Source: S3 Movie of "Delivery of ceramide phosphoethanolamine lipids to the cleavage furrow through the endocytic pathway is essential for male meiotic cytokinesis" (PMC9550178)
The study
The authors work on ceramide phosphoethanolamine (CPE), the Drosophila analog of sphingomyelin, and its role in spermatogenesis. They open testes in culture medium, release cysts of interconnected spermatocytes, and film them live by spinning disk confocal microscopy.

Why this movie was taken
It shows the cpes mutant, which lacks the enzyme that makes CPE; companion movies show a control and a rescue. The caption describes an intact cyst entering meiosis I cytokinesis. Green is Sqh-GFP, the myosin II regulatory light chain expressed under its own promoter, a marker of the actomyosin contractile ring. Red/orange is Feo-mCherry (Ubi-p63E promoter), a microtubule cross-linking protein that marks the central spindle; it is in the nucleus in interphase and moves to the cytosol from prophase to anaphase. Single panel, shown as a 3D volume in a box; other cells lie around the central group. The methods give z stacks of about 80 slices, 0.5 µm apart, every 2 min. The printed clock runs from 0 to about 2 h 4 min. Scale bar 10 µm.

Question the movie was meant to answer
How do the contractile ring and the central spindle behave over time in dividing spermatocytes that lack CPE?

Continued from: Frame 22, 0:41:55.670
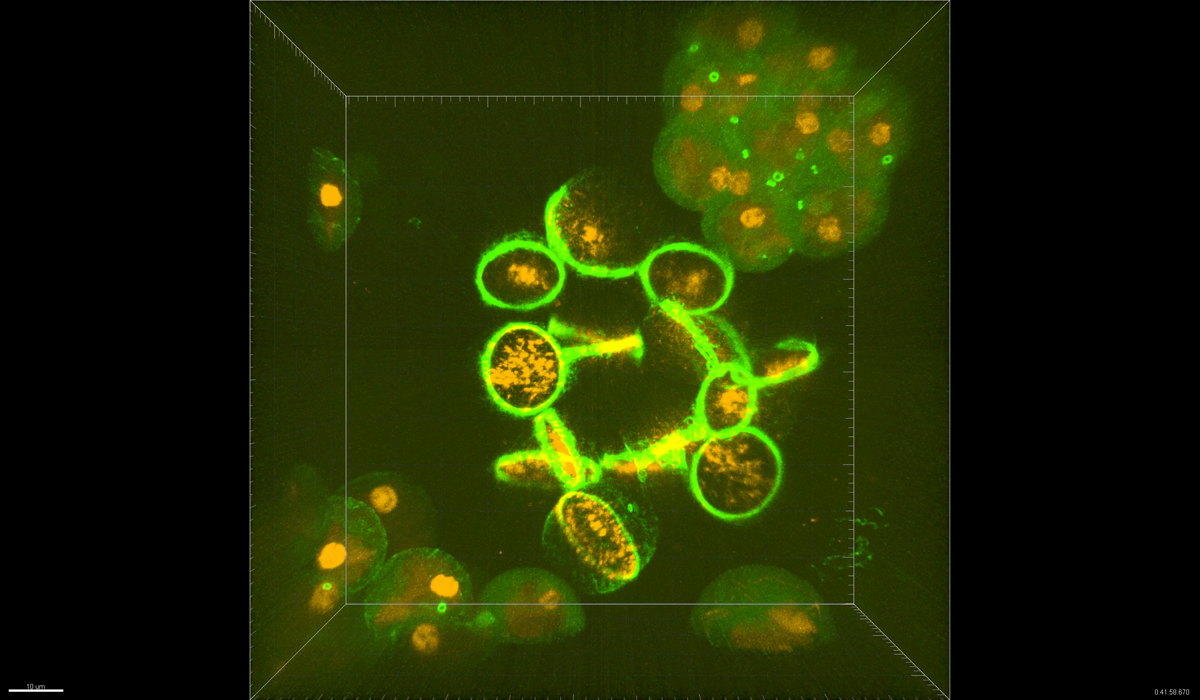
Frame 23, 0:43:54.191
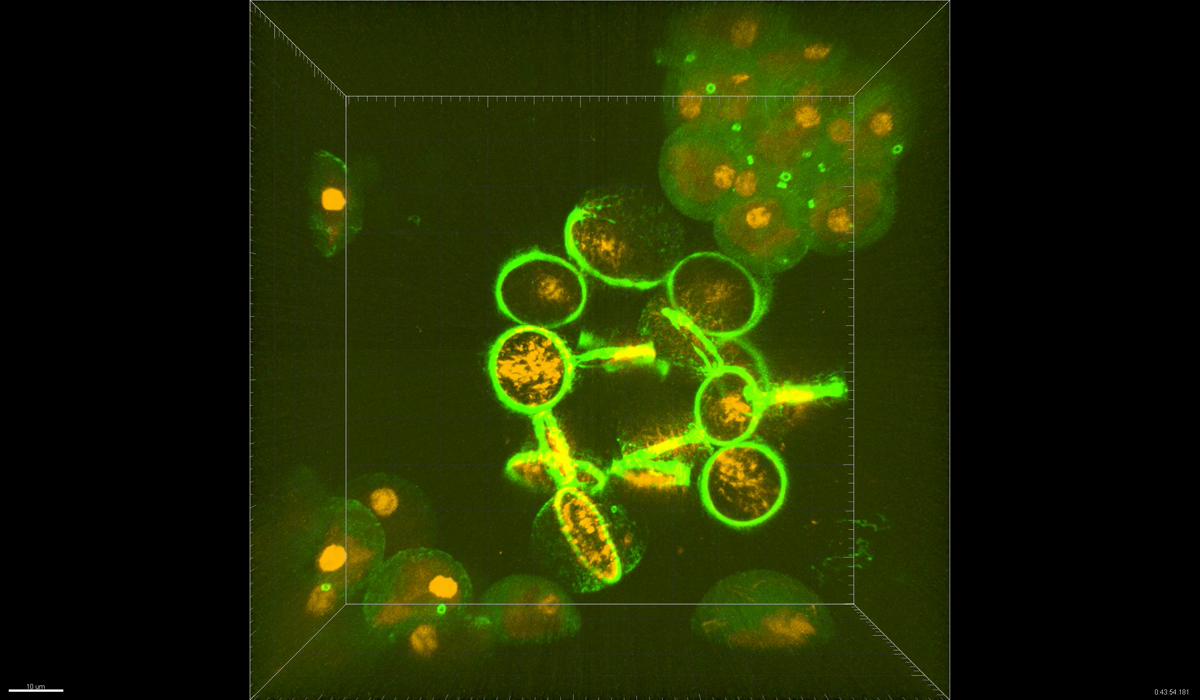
Failure is spreading beyond the top cell. The edge-on ring between the interphase-side ring and the small right ring has split into a bar and a separate thin strand with free ends, and Sqh specks now dot the rounded cortex around it. Inside the cyst, another edge-on ring has frayed to thin strands over half its length. The ring beside the interphase cyst is still closed but has lengthened by about a tenth and thinned along its upper and left sides, while its Feo clump has loosened into faint, fine streaks. Myosin is thus probably not maintained once the spindle detaches and fades. The left neighbour is intermediate: its Feo clump is shrinking inside a closed but increasingly uneven hoop.

In the top cell, the free upper end of Sqh has frayed into fine strands, while specks persist over the bulging cortex. Its filament bundles are probably splaying as they lose cross-linking or membrane anchorage.

The large lower-right ring shrank another 6 to 9% and its Sqh thickened, as expected when a ring constricts and concentrates its myosin. Its Feo lies near the rim mainly on the upper left, and has been sparse along the rest since this ring became visible, so constriction can proceed with contact over only part of the rim. The left midzone stays filled with Feo inside a robust ring.

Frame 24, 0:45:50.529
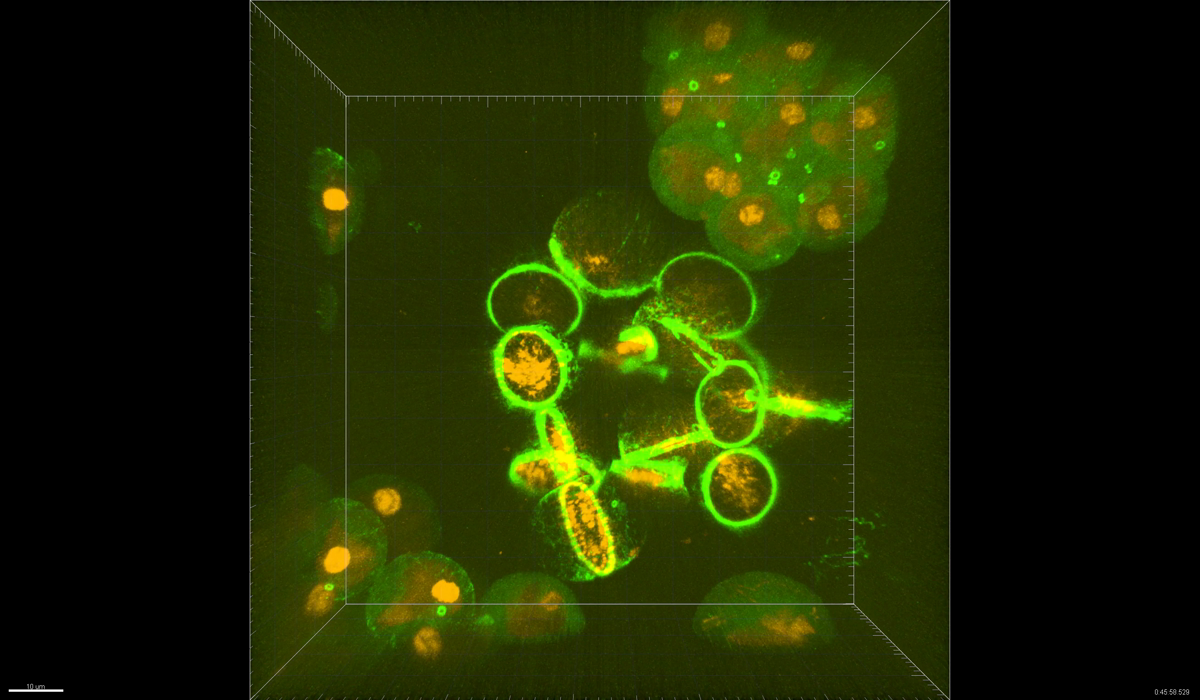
Detached contractile rings are now relaxing. The ring beside the interphase cyst has widened by roughly a tenth along its long axis, without narrowing across it, as its Sqh thinned to a fine line; its Feo is almost dispersed. The small right ring has lengthened similarly and thinned, and its Feo clump has loosened into strands. Probably myosin is lost faster than it is replaced once the spindle dissolves, so cortical tension and cytoplasmic pressure reopen the equator. In the left neighbour Feo has nearly vanished and Sqh has thinned; its apparent lower gap may be overlap with the ring below.

The top cell has lost its projecting upper Sqh end, leaving an arc along the lower left of a rounded cortex. The edge-on ring inside the cyst, already reduced to strands over half its length, has abruptly shortened into a cup around its Feo; rupture and recoil are likelier than turning alone.

By contrast, the lower-right and left-midzone rings, which retain substantial Feo, narrowed about a tenth or more in one dimension and slightly in the other, supporting a link between spindle persistence and constriction.

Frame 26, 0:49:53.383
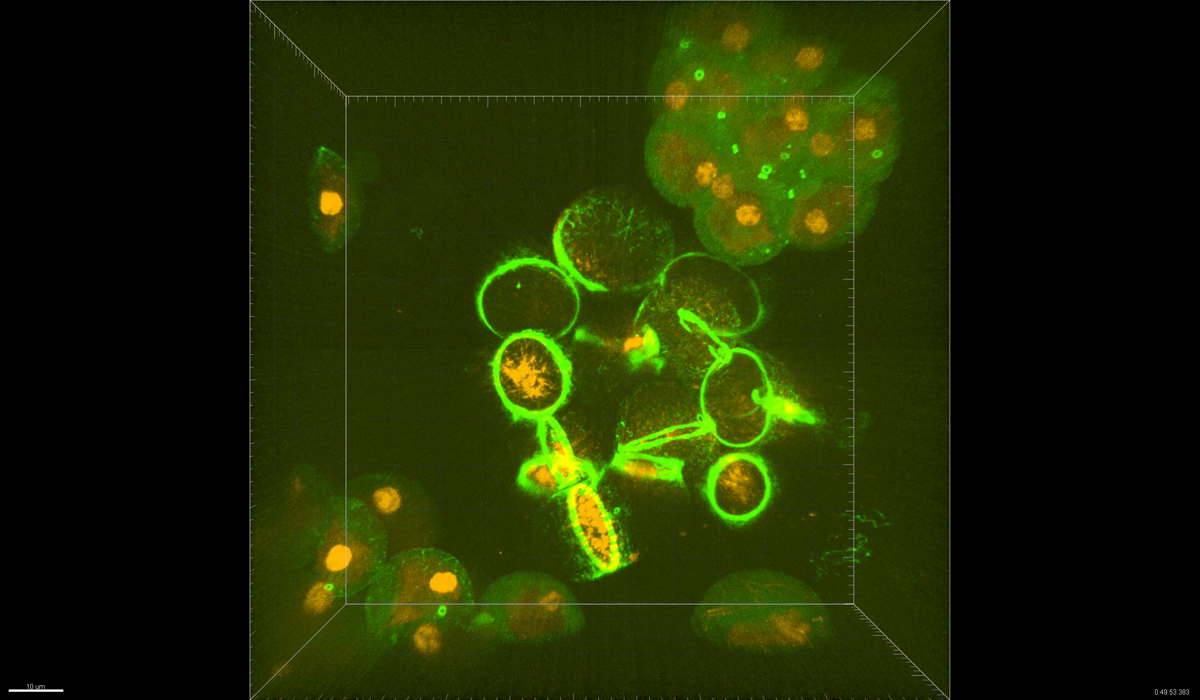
Detachment has reached the left midzone, so my best example of stable coupling no longer holds. Its Feo bundles have drawn off much of the rim into a star-shaped clump with dark gaps around it. Its ring has stopped narrowing and widened by about 5%, though turning could account for so small a change.

In the rings that detached earlier, relaxation continues. The left neighbour and the small right ring have each lengthened by roughly a tenth as their Feo faded to almost nothing, and the ring beside the interphase cyst is now only a faint Sqh line. The top cell's Sqh is spreading into a filament mesh over its rounded cortex, probably as equatorial myosin disperses.

The lower-right ring still constricts, losing about 16% in both dimensions around a loosening Feo clump largely separated from its rim. Full spindle contact is therefore not needed for closure. The latest cell keeps Feo against its Sqh, and its ring has also shortened, by something under a tenth in these four minutes, so it too can contract. The edge-on ring to the right has shortened by about a third, from recoil or turning.

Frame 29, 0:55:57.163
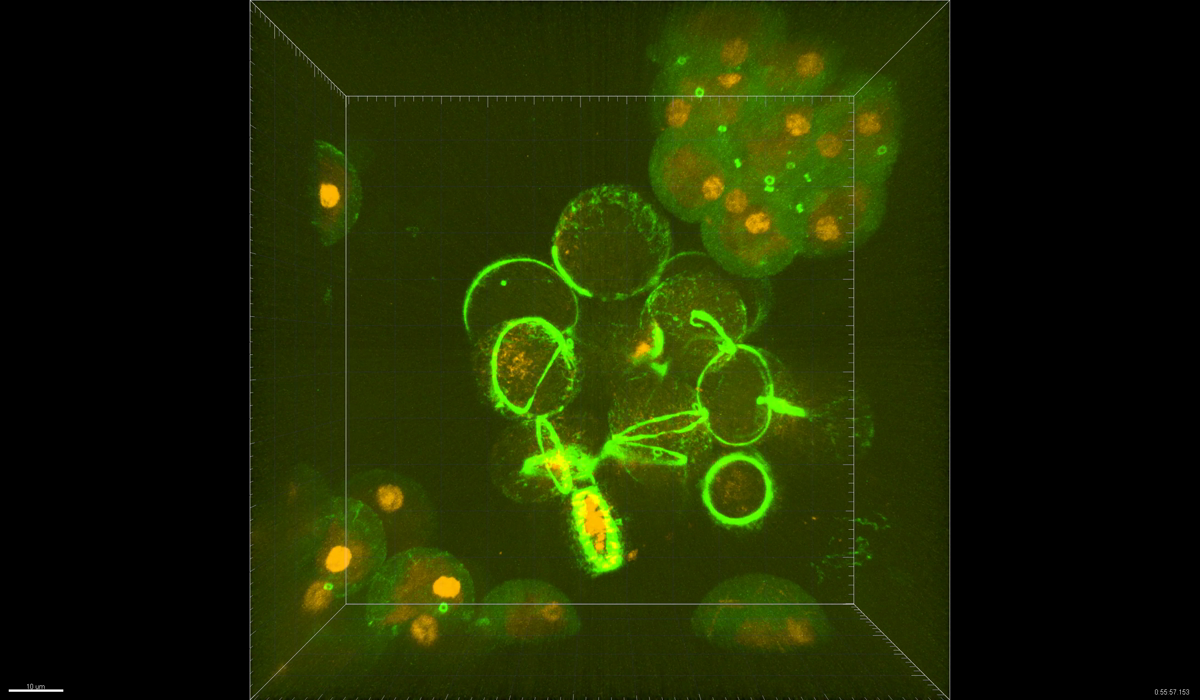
Constriction has now failed even in the ring that went furthest. The lower-right ring reached its smallest size around 52 minutes, then reopened by about a tenth as its Feo dispersed, though its Sqh stays thick and closed. Without firm spindle contact, a ring can therefore begin closing but apparently cannot hold it.

The left midzone shows a new failure. Within two minutes, one side of its ring straightened into a taut Sqh strand crossing inside a bulging cortex, while its Feo star faded to specks. The ring has probably peeled from, or slipped along, the membrane while keeping tension, which suggests weakened membrane anchorage; tilt makes it hard to tell which.

The left neighbour's ring has widened further into a thin arc, and the one beside the interphase cyst has almost vanished. The top cell is round, its mesh now mostly scattered specks, so it has abandoned its furrow. The latest cell still has dense Feo, but it is massing centrally within clumpier Sqh, perhaps beginning the same sequence.

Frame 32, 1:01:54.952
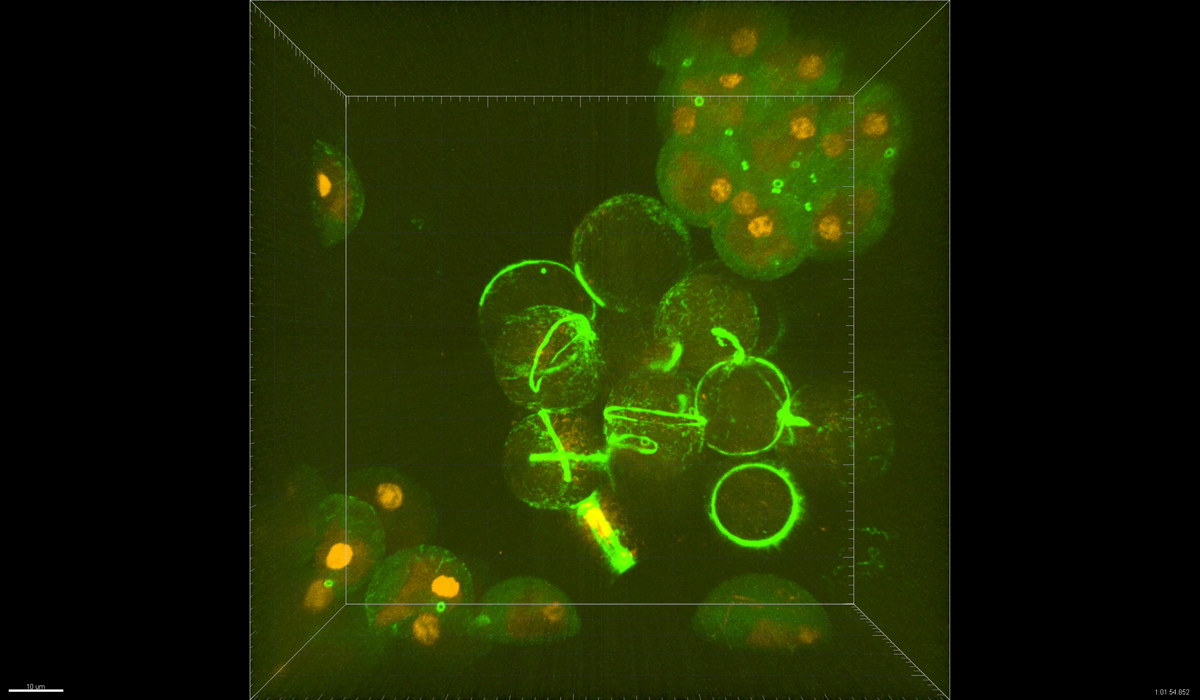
Reopening of the furrows is now the cyst's dominant behaviour, and it can happen without rupture. The lower-right ring has widened steadily by more than a quarter, in both dimensions, while staying closed; its Sqh is thinner than at its smallest size and its Feo is almost gone. Myosin turnover or loss of crosslinks probably lets a continuous ring be stretched by cortical tension elsewhere.

Rupture also occurs. In the left midzone, the taut Sqh strand thinned and parted at about 59 minutes, its lower stump drawing back into a hook on the surviving ring, so that strand was carrying tension. What remains is a narrow loop gathered toward one side of a round cell, consistent with membrane slippage, though turning contributes.

Feo has also collapsed in the crossed, edge-on rings at the lower left, from a bright clump to faint streaks within about four minutes, and has largely faded beside the central Sqh cup. Their Sqh remains as taut bars or a cup, so myosin outlasts the spindle there. In the latest cell, the narrowing is mostly rotation: ring length is nearly unchanged. Its dense Feo has withdrawn from the lower end, so local uncoupling is probably starting here too.

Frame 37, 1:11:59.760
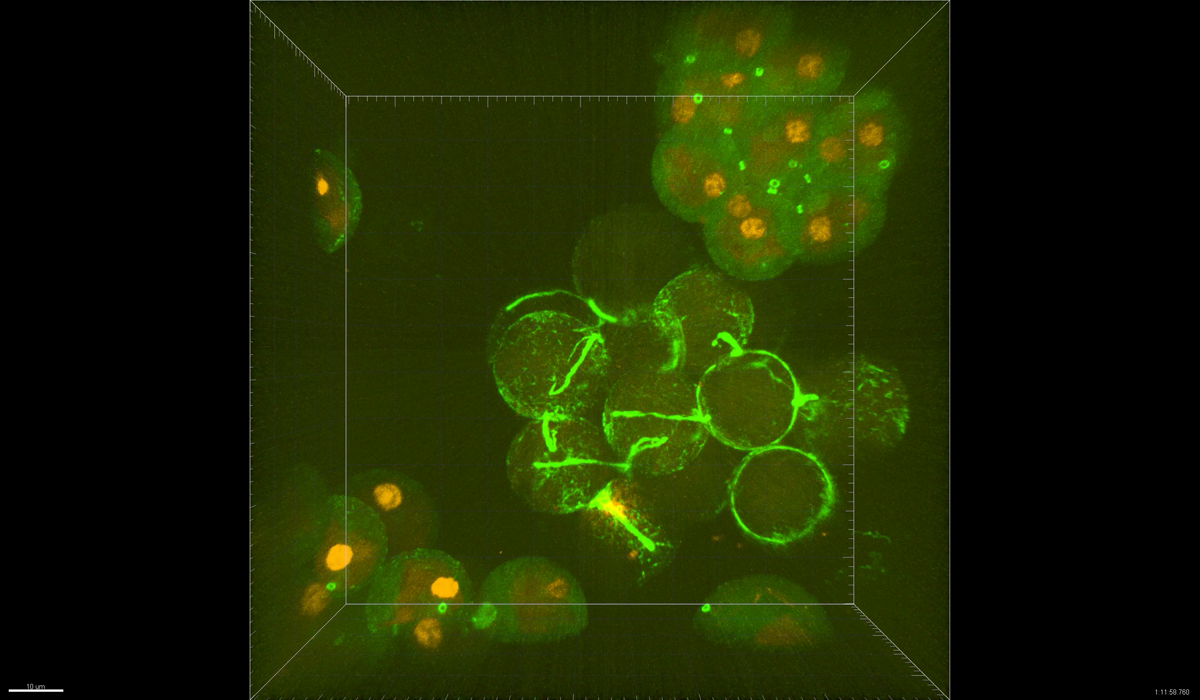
The cyst is losing its last central spindle while its contractile rings are stretched, broken or dispersed. In the latest cell, Feo gradually collapses from a dense bar into a clump at one end, with scattered grains around it. The opposite end of its Sqh has narrowed, and by the end it is shedding specks over the cortex, so this cell is following its sisters' sequence.

The crossed rings show two fates. One bar held its length at first, then shortened by about half within several minutes into a hook, suggesting that its far side detached and recoiled; the other remains taut. The left neighbour's Sqh arc has split into shorter pieces. The lower-right ring has widened by another 15% or so in both dimensions, and its Sqh is now thin and uneven, supporting passive stretching.

Meanwhile Sqh specks and short filaments cover several rounded cortices, probably myosin no longer confined to the equator. The top cell has lost even these. None of the cyst cells has completed a furrow.

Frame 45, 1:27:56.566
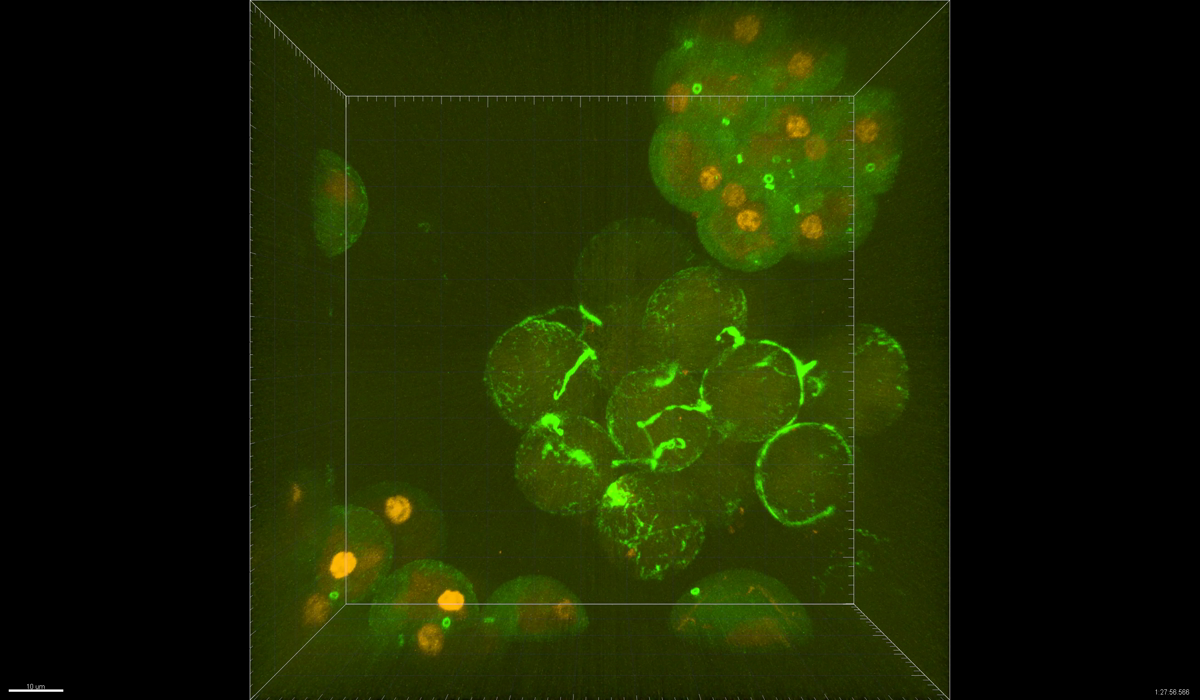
The cyst has lost its last organised central spindle, and its remaining contractile structures are failing one by one. In the latest cell, the Sqh bar shortened steadily from its lower end, losing about half its length by 1:18 and leaving a clump at the opposite end. As Feo dwindled to grains, Sqh spread into a coarse filament mesh over the rounded cortex, repeating the top cell's course.

The crossed bar I called taut has also let go at one end. It shortened by roughly half over about ten minutes while staying thick, so this is probably slow contraction against drag, not a purely elastic snap. The bar beside it has bent and slackened.

The lower-right ring stopped widening at nearly full cell width. Its lower right side frayed into specks from about 1:20, and by the end it is an open C, so stretching probably preceded its break. Its upper neighbour is thinner and patchier. Myosin thus persists long after the spindle, but without closing a furrow.

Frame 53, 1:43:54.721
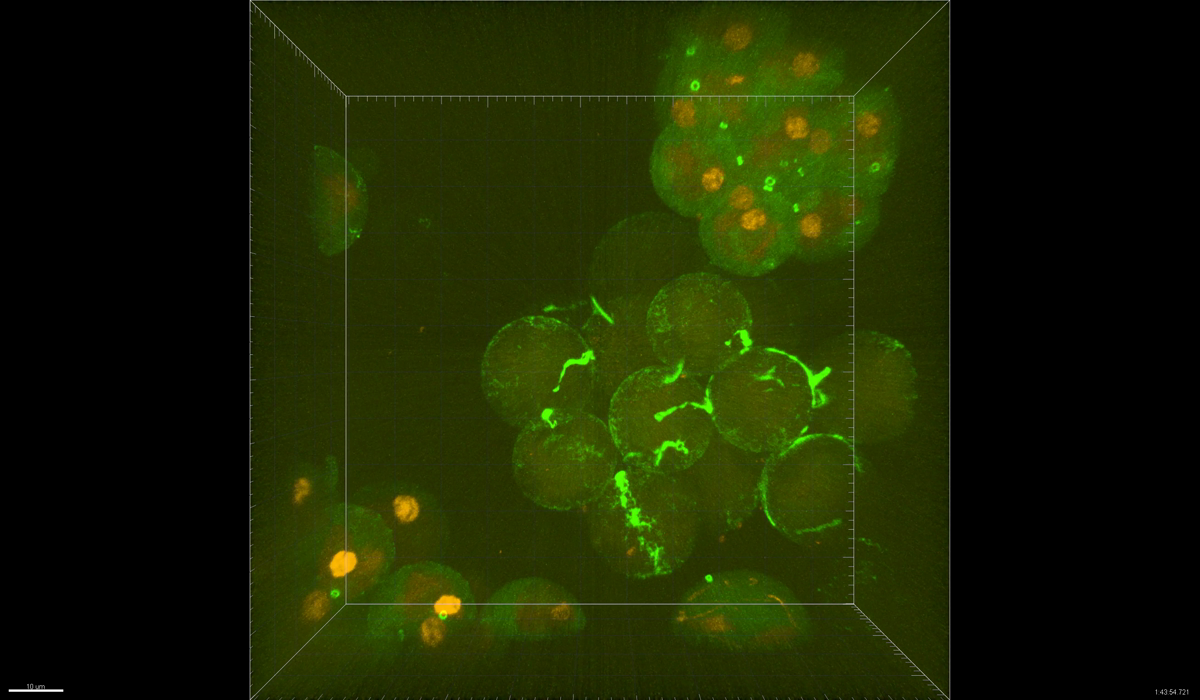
The cyst's failed division machinery is breaking down further, with no new central spindles or furrows. The latest cell looks at first like an exception: its coarse Sqh mesh has thinned over the cortex while clumps lined up in a row across the cell. Only scattered Feo specks remain there, and the row is ragged and does not tighten, so I doubt this is a second attempt at a ring. Leftover actomyosin is probably contracting into aggregates; the cell turning a mesh belt edge-on could give the same picture.

In its upper-left neighbour, the lower Sqh clump dispersed into faint specks within several minutes, leaving a smaller upper one. The central bar has shortened modestly, and the bar below lost its trailing strand. Of the two large right-hand rings, the lower is thinner and more fragmented, and the upper has lost much of its left side. Bleaching may add to this, but ring canals in the interphase cyst stay bright, so the loss is mainly selective: thick, compact remnants outlast thin, spread-out myosin.

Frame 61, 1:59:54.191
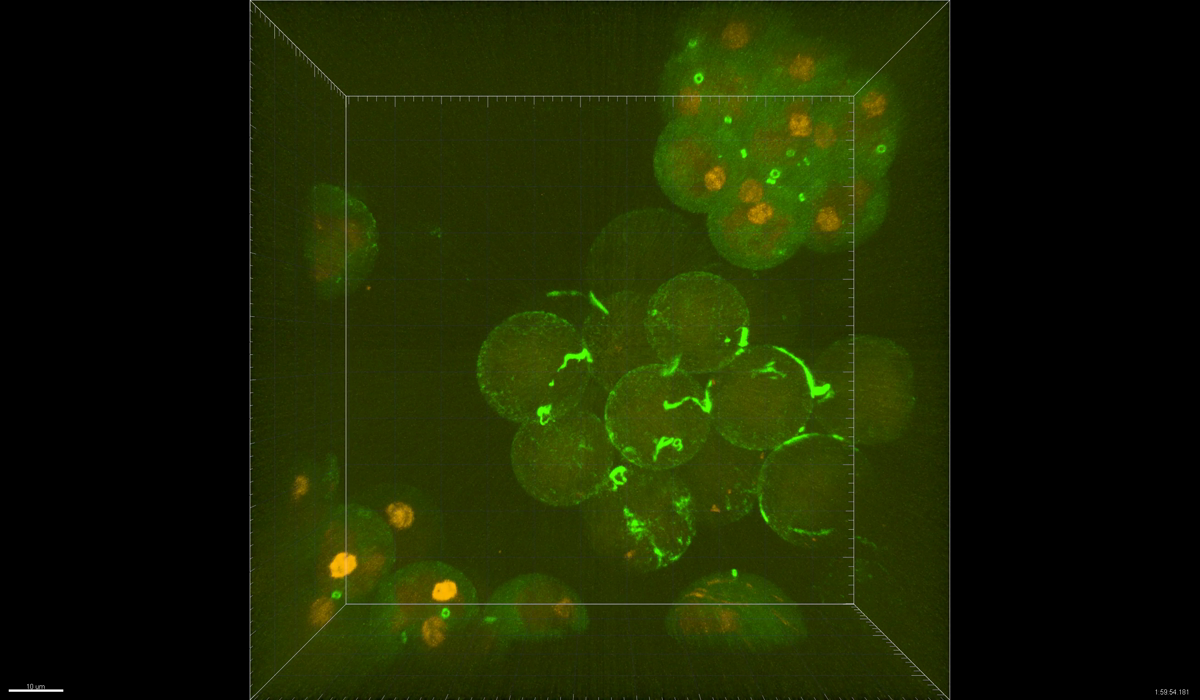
The cyst has ended as rounded, undivided cells carrying leftover actomyosin. The latest cell's row of Sqh clumps did not tighten. It held, with some wavering, for several minutes, then opened into patches on both sides of the cortex, leaving a separate hooked clump at the upper end. A loose mesh belt briefly seen edge-on, which I offered as an alternative, now fits better than aggregation alone, though some fragmentation probably occurred too. Whatever its form, this belt is not constricting.

Elsewhere, change is slow. The left cell's Sqh remnant lost its lower strand and shrank toward its upper clump, and the upper right-hand ring's forked end collapsed into a compact mass. Residual contraction, no longer opposed by a closed ring, probably gathers these pieces.

Feo remains only as haze and scattered specks, with no new midzone. Without CPE, this cyst built rings and spindles but could not keep them coupled or complete a furrow. If nuclear division finished, these cells are probably multinucleate, but DNA is unlabelled.

